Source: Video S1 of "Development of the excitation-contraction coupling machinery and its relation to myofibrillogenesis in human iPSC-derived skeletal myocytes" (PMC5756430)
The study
The authors differentiate Pax7+ muscle progenitors, made from human induced pluripotent stem cells, into skeletal muscle cells in culture, and follow myofibrils, membrane junctions, ion channels and calcium signals over days to weeks.

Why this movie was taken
It tests mature myocytes (more than 3 weeks of differentiation) by switching the bath to a depolarising solution with 50 mM K+ and no calcium. Cells are loaded with the calcium dye Fura-2 and viewed with a 40x objective at 37 °C. The movie has two consecutive parts, apparently of the same field. First, the 340/380 nm ratio in false colour (blue low, red high intracellular calcium); then raw images with 380 nm excitation (cyan), in which cell shape and position are easier to follow; Fura-2 signal at 380 nm falls as calcium rises. "Start" is an overlaid label. Images in the study were taken every 1.2-1.6 s; many movie frames are repeats. No clock or scale bar is known, and the moment of the solution switch is not stated.

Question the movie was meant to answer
What happens to intracellular calcium and to the shape or position of the cells when the membrane is depolarised?

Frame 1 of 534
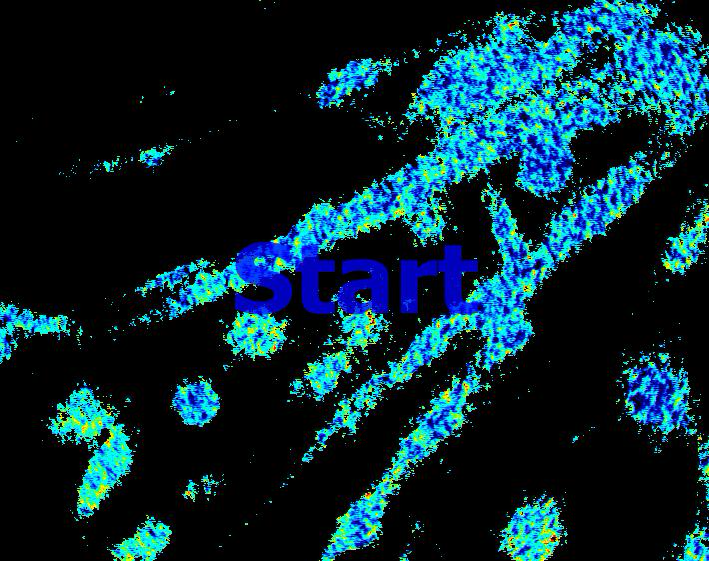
These are human iPSC-derived skeletal muscle cells, and at this moment they appear to be at rest, with calcium held low. Long, tapering myocytes lie roughly parallel, some touching or crossing in a branched arrangement, among rounder and shorter cells that may be less differentiated, unfused or poorly attached; the ratio image alone cannot identify them.

In mature skeletal muscle, the voltage sensor Cav1.1 in the surface membrane and T-tubules is mechanically coupled to RyR1 in the sarcoplasmic reticulum (SR). Depolarisation shifts Cav1.1, RyR1 opens, stored calcium floods the cytosol, and calcium binding to troponin lets myosin pull on actin. SERCA pumps then refill the store. Raising bath K+ to 50 mM should collapse the K+ gradient and depolarise every cell without a nerve. With no calcium outside, entry cannot supply the signal, so a prompt rise would point to SR release, and shortening would show that myofibrils respond to it.

The Fura-2 ratio is low along the whole length of the elongated cells, with no cell or region standing out as activated. The fine speckle is probably ratio noise rather than calcium sparks. Some small round cells read slightly higher, perhaps from weaker dye signal or a higher resting level.

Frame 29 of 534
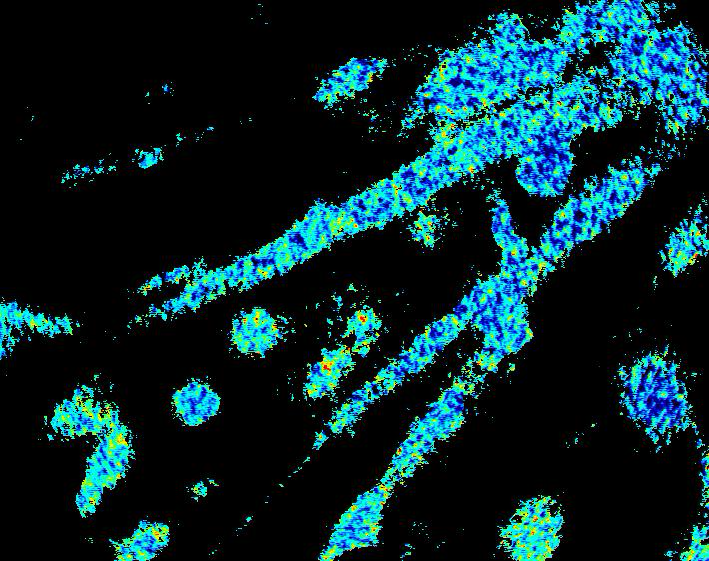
The myocytes are still at rest: cytosolic calcium stays low along their whole length, and their tips and branch points hold position, so neither SR release nor shortening has begun. The simplest reading is that the high-K+ solution has not yet reached them, though the movie does not mark the switch. This stretch therefore serves as a baseline, with RyR1 presumably mostly closed and SERCA and membrane extrusion balancing any leak. It also shows no spontaneous calcium waves or twitches, which cultured myotubes can produce.

The speckle in the long cells rearranges from image to image without spreading or building up, which supports the earlier view that it is ratio noise. The pair of small cells between the two long myocytes differs slightly: high-ratio spots keep reappearing in them, but they flicker and never spread through the cell. That could reflect raised resting calcium in stressed or immature cells, but these cells look dim and patchy, so weak dye signal is at least as likely.

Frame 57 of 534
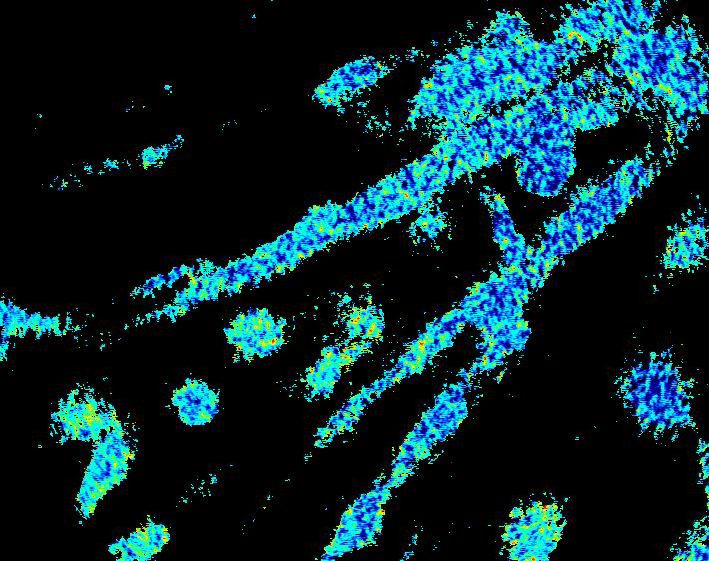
The myocytes give their first calcium response soon after the "50mM K" label (frames 33-36), which probably marks the solution change, so the movie does offer an approximate time for it. Calcium is still low in the first image after the label. By frame 40, the third new image and so roughly 4-5 s later if none were dropped, it is rising, most strongly in the thin, tapering half of the upper myocyte. By frame 42 it is clearly raised in both long cells and in the rounded cell against the upper one, and the overlap of the branched cells has just begun to shift. Cav1.1 opens RyR1 within milliseconds in skeletal muscle, so the lag more likely reflects bath exchange and gradual depolarisation than slow coupling.

The fall to low calcium at frame 43 is not recovery. The recording jumps back to its first images, with "Start" shown again, so frames 43-57 repeat the same baseline rather than a second rest.

The small paired cells still show high-ratio spots that come and go without spreading, and similar spots flicker in the neighbouring round cell, which favours weak dye signal over a local calcium response.

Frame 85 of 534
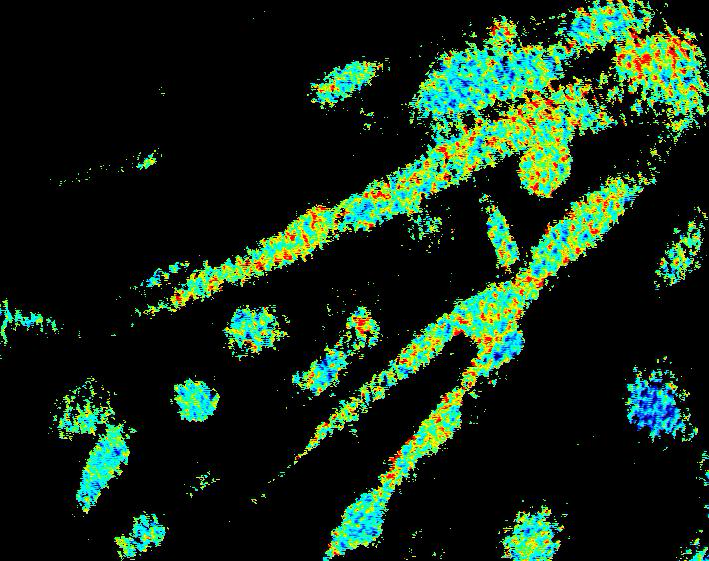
The myocytes rest again through the repeated baseline and then respond a few images after the "50mM K" label: cytosolic calcium climbs from about frame 81 and is high in both long cells by frame 85. The rise builds over several images rather than in one jump, which at 1.2-1.6 s per image means several seconds. It is not quite simultaneous. The thin half of the upper myocyte leads, with its thicker half, the branched cells and the attached rounded cell an image or two behind. Cav1.1 opening RyR1 at many sites would fit, with the stagger perhaps set by the arriving solution front; a slow wave or local differences in coupling are also possible. With calcium absent from the bath, the SR is the likely source.

The response differs between cells. The rounded cell against the upper myocyte rises strongly, the broad cell beside it less and later, a small well-loaded round cell modestly, and the isolated round cell at the far side stays low, perhaps because it lacks a mature SR or coupling machinery.

Shortening has begun by frame 85. The overlap of the branched cells and the swollen end of the lower arm draw together, shortening the stretch between them by about 6%, and the isolated round cell is pulled sideways although its own calcium is low.

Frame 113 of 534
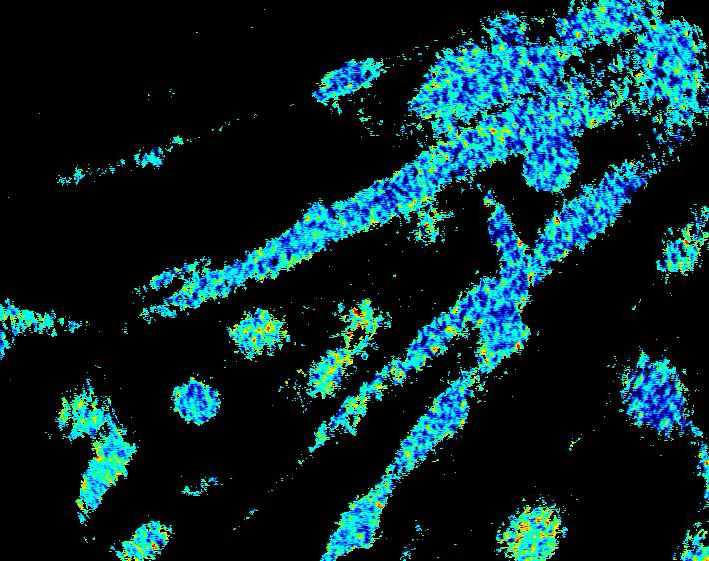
The myocytes contract while calcium is at its peak, then relax and clear it. Calcium is highest around frames 86-89. The lower arm of the branched cells is then shortest, by nearly a tenth between the overlap and the swollen end, and the upper arm looks narrower. The isolated round cell is carried about a quarter of its own diameter although its calcium barely rises, so it is dragged passively by its neighbours. Different regions move in different directions, which sample drift would not produce. As the arm relaxes, the rounded cell slides along the upper myocyte toward its crowded thick end, perhaps pulled by the cluster there.

Calcium halves by about frames 92-96, some 4-14 s after the peak, and then falls more slowly to near baseline around frames 107-113, at a broadly similar pace in both long cells, the broad neighbour and the attached cell. Release has probably stopped, with SERCA outpacing leak and extrusion into the calcium-free bath helping. If high K+ is still present, Cav1.1 has probably inactivated, shutting RyR1; SR depletion or washout could also end the signal.

Most landmarks are back near their places by about frame 98, but the rounded cell stays slightly displaced. Several scattered small cells keep their speckled ratio and did not share the transient in full.

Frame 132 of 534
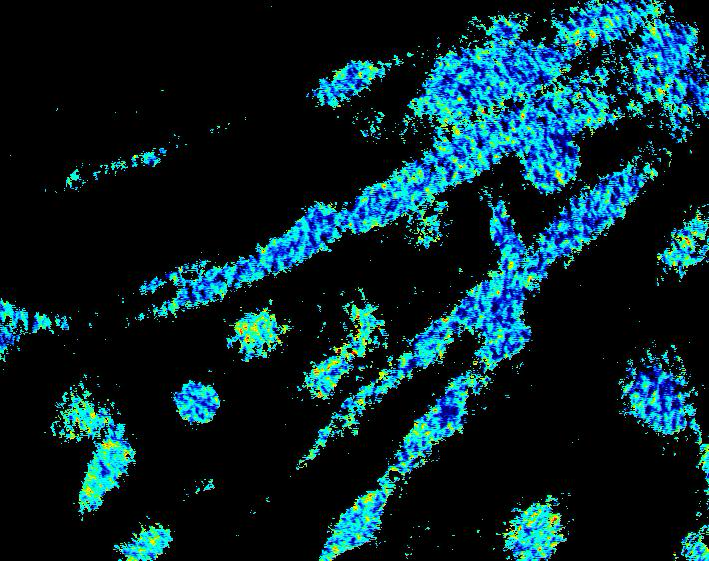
The myocytes settle close to their resting calcium level. The last slow part of the decline is nearly over: the upper long cell loses a little more signal, the branched one hardly changes, and no second rise appears in either. SERCA and membrane extrusion have therefore probably come back into balance with a small leak. If high K+ is still in the bath, the membrane should remain depolarised, so the lack of renewed release would fit inactivated Cav1.1 keeping RyR1 closed. A depleted SR or washout of K+ would look the same here; a second stimulus after repolarisation could help separate them.

The tips, the branch point and the attached rounded cell hold position, so any contraction is over and no further shortening or relaxation can be seen. The small speckled cells keep their higher, flickering ratio while the long cells return to rest, again favouring weak dye signal over a shared calcium response.

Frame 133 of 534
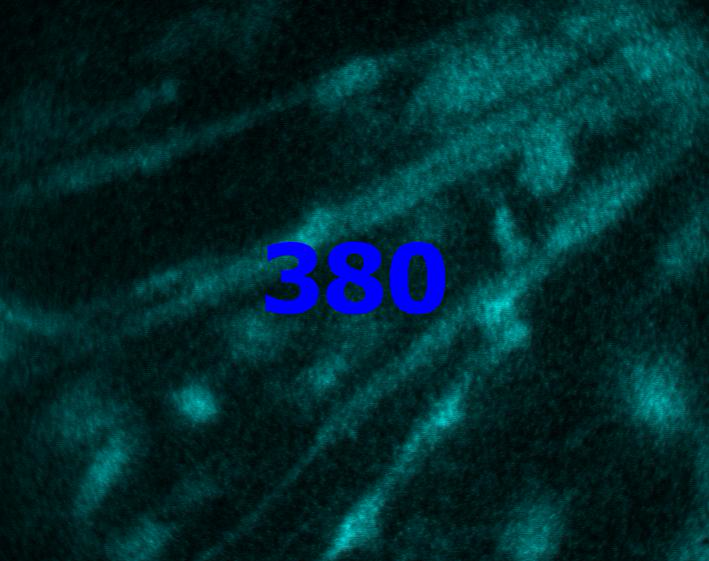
The myocytes have not necessarily changed here: the recording switches to raw 380 nm Fura-2 signal from the same cells, probably replaying the stimulus from rest. High 380 nm signal goes with low calcium, but dye load and cell thickness also affect it, so brightness cannot be compared between cells as calcium.

This view corrects my earlier notes on shape: the "tips" I followed were partly where dim signal fell out of the ratio image. The upper myocyte and the thinner arm of the branched one continue well beyond them, and the fragments above belong to a long, thin process reaching toward the spindle-shaped cell. The "branched myocyte" may be several overlapping cells, since its side spur and lower arm look partly distinct.

The paired small cells and their round neighbour are dim, supporting weak dye signal as the cause of their speckle. The isolated round cell is well loaded, so its low ratio probably reflected a real lack of response.

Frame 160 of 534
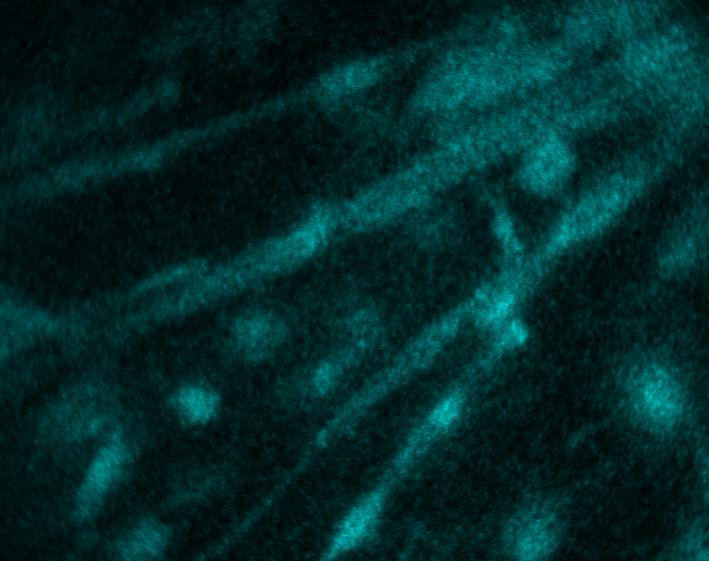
The myocytes stay at rest through this stretch, with no sustained fall in 380 nm signal to indicate release of SR calcium. The signal is not climbing either, as it would during recovery from a transient, which supports the idea that this part replays the recording from its baseline. RyR1 is presumably still mostly closed.

The layer also holds still up to the last image. The rounded cell, the step in the upper myocyte, the side spur and the overlap of the branched cells keep their places to within about a twentieth of a myocyte's width, without any growing displacement. Small differences in how sharp these outlines look are image noise, so there is no sign of early shortening. This gives a clean resting position against which any later contraction can be judged.

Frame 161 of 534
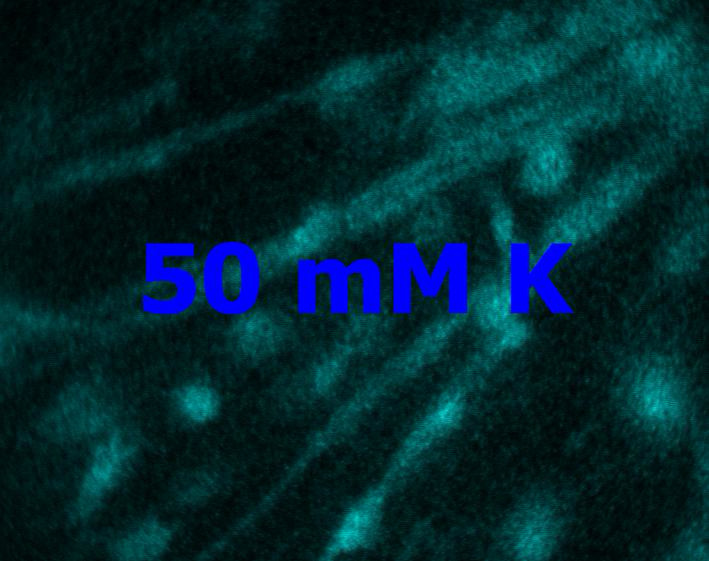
The myocytes are still essentially at rest as the "50 mM K" label appears. Their 380 nm signal stays within its usual image-to-image scatter in the upper myocyte, the long thin process and the scattered round cells. Only the overlap and upper arm of the branched cells dip, by about 5-8%. That could be a first trace of SR release through RyR1, but a single image cannot establish it.

No shortening is visible: the step in the upper myocyte, the side spur, the overlap and the isolated round cell all keep their places. The recording is therefore at the same stage as under the label in the ratio part, where calcium was also still low. The label hides part of both long cells and is probably an approximate rather than exact switch time. A fall shared by the muscle cells and a directed, growing displacement would be needed to call a response.

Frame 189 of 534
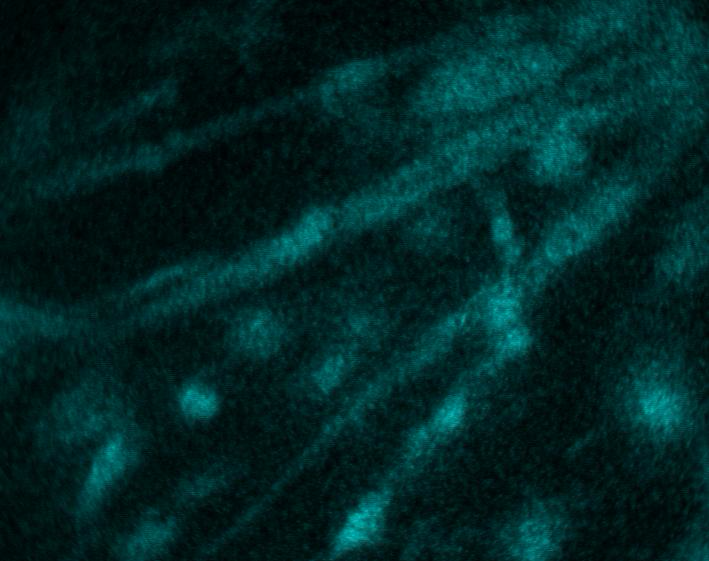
The myocytes go through their whole high-K+ response here: calcium rises, the myofibrils pull, and both then recover. The 380 nm signal starts to fall around frames 168-169 and bottoms out around frames 172-180, down about 15-20% in the upper myocyte and 25-30% in the branched cells, the attached rounded cell and parts of the long process. Scattered round cells fall less, so bleaching is not the cause. By frames 187-188 the signal is mostly restored, as expected when SR release stops and SERCA reclaims the calcium.

Contraction follows the fall closely. The lower arm of the branched cells first shortens near its swollen end, stretching the part next to the overlap, which then shortens too. At frames 172-174 the overlap and swollen end are about 10% closer together, and by frame 180 nearly back. The side spur swings the other way, and the isolated round cell is carried along passively. The rounded cell slides late along the upper myocyte and only partly returns. These different directions rule out simple drift.

Two single images look out of order: frame 177 shows resting positions, and frame 189 looks like the declining contraction of about frames 176-178. Neither should be read as a separate twitch or a second release.

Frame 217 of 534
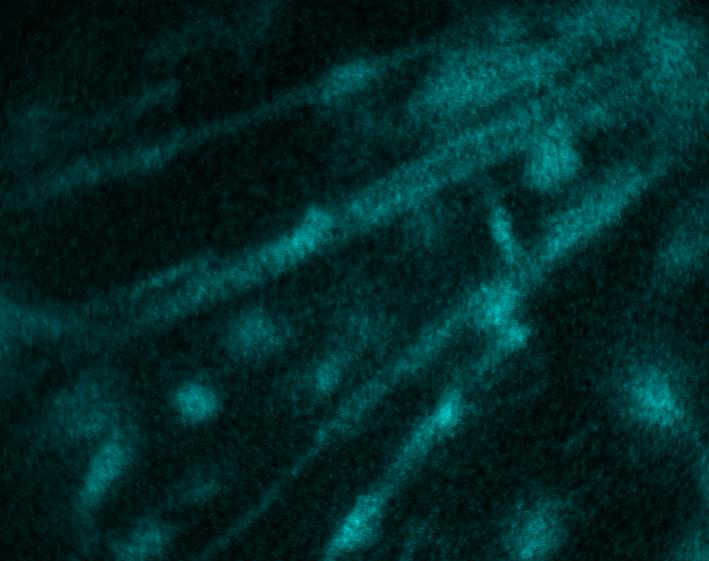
The myocytes have recovered and stay quiet over this interval. From frame 190 the 380 nm signal in both long cells and the long process is mostly within about a tenth of its resting value and shows no further shared fall, so no second release follows. SERCA and extrusion are probably holding cytosolic calcium low while RyR1 stays closed. If K+ is still high, inactivated Cav1.1 would explain the silence, but a depleted SR or washout would look the same.

The apparent brightening and shift just after frame 189 come from that one image, which seems to belong to the earlier contraction, rather than from the cells relaxing now. After it the layer barely moves. The overlap and both ends of the lower arm are back close to their resting places, so the shortening was reversible. The rounded cell remains displaced along the upper myocyte by about a tenth of its own diameter, and the upper myocyte's step is very slightly shifted. That suggests a small lasting rearrangement of attachments after the pull rather than continued tension, although slight residual tension cannot be excluded.

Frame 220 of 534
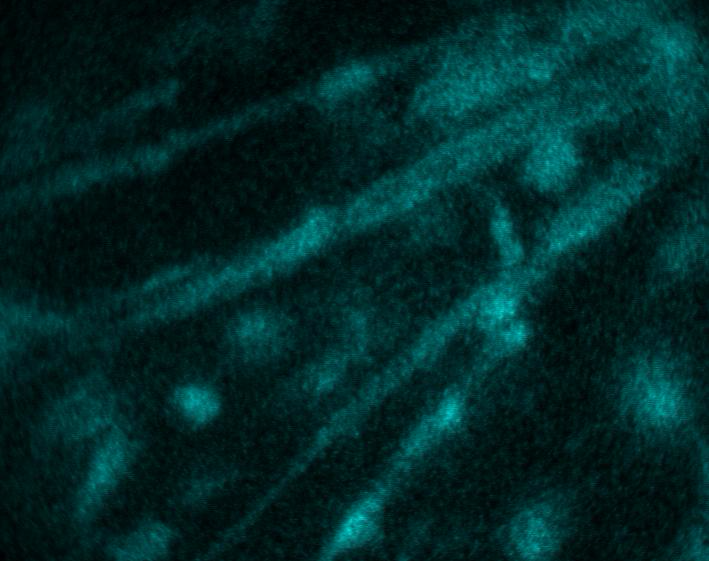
The myocytes do not visibly change state here. Their 380 nm signal neither falls nor climbs in a sustained way in the upper myocyte, the long process or the branched cells, so no new SR release follows the transient already seen. RyR1 is probably mostly closed again, with SERCA and extrusion matching any leak.

The outlines only jitter. The side spur, the overlap and the arms of the branched cells stay close to their resting places, without the directed, growing displacement seen during the contraction, and the rounded cell keeps its small leftover shift along the upper myocyte. The response to high K+ was therefore one calcium transient with one contraction and relaxation, and not a sustained contracture over this recording. Weak twitching below the image noise cannot be excluded.

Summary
In skeletal muscle, depolarisation moves Cav1.1, which opens RyR1 without needing calcium entry (PMC8258685). SR calcium activates the myofibrils, then SERCA refills the store. The movie shows calcium rising and the cells contracting and relaxing once. It has no clock and is edited with repeats, so times are frame numbers. Frames 1-42 run from rest through the "50mM K" label into the first rise; frame 43 jumps back to the start, and frames 43-132 show the whole response. Calcium begins to rise around frame 81, peaks around frames 86-89, halves by about frames 92-96 and is near rest by about frames 107-113, with no second rise. The isolated round cell barely responds. With no calcium in the bath, SR release is the likely source; SERCA uptake and closed RyR1 probably end it.

Frames 133-220 show the same recording at 380 nm: the signal falls from about frame 168, is lowest around frames 172-180 and is mostly restored by frame 188, while the cells shorten and return. Frames 177 and 189 look out of order. After frame 220 the same recording repeats.

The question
The movie answers both parts. Calcium rises over several seconds in the long myocytes, starting two or three images after the label (roughly 3-5 s if no images were dropped), and falls back within some tens of seconds. If the label marks the switch, this lag includes bath exchange. Shape changes too: the lower arm of the branched cells shortens by about 10% between the overlap and its swollen end at peak calcium (frames 86-88, and 172-174 at 380 nm) and then relaxes. Neighbours are dragged in different directions, and the attached rounded cell stays slightly displaced. The ratio and 380 nm images agree on these movements, so dye dropout does not explain them. SR origin and myofibril pull are inferred; neither was blocked here.

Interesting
1. At frames 85-89 the isolated round cell stays low although well loaded, yet is carried about a quarter of its diameter, while the rounded cell attached to the upper myocyte rises strongly. The isolated cell may lack coupling machinery and be moved only by its neighbours. The difference is clear, its cause uncertain. Caffeine, which opens RyR1 directly, followed by Cav1.1, RyR1 and myosin staining of the same cells, would test this.

2. The transient ends without a second rise (frames 89-132). If K+ remained high, Cav1.1 inactivation is likely, but SR depletion or washout also fits. I am moderately sure of inactivation. Caffeine during sustained K+ would test store content; repeat K+ after different recovery times would test inactivation.

3. The response is uneven within cells. The thin half of the upper myocyte rises an image or two before the rest (frames 81-84), the swollen end of the lower arm stays lower throughout, and that arm shortens near its swollen end before the part next to the overlap (frames 168-173). Solution arrival, patchy coupling, thickness or nuclei could contribute; confidence in the cause is low. Faster imaging with a tracer dye in the new solution, followed by junction staining, would test this.

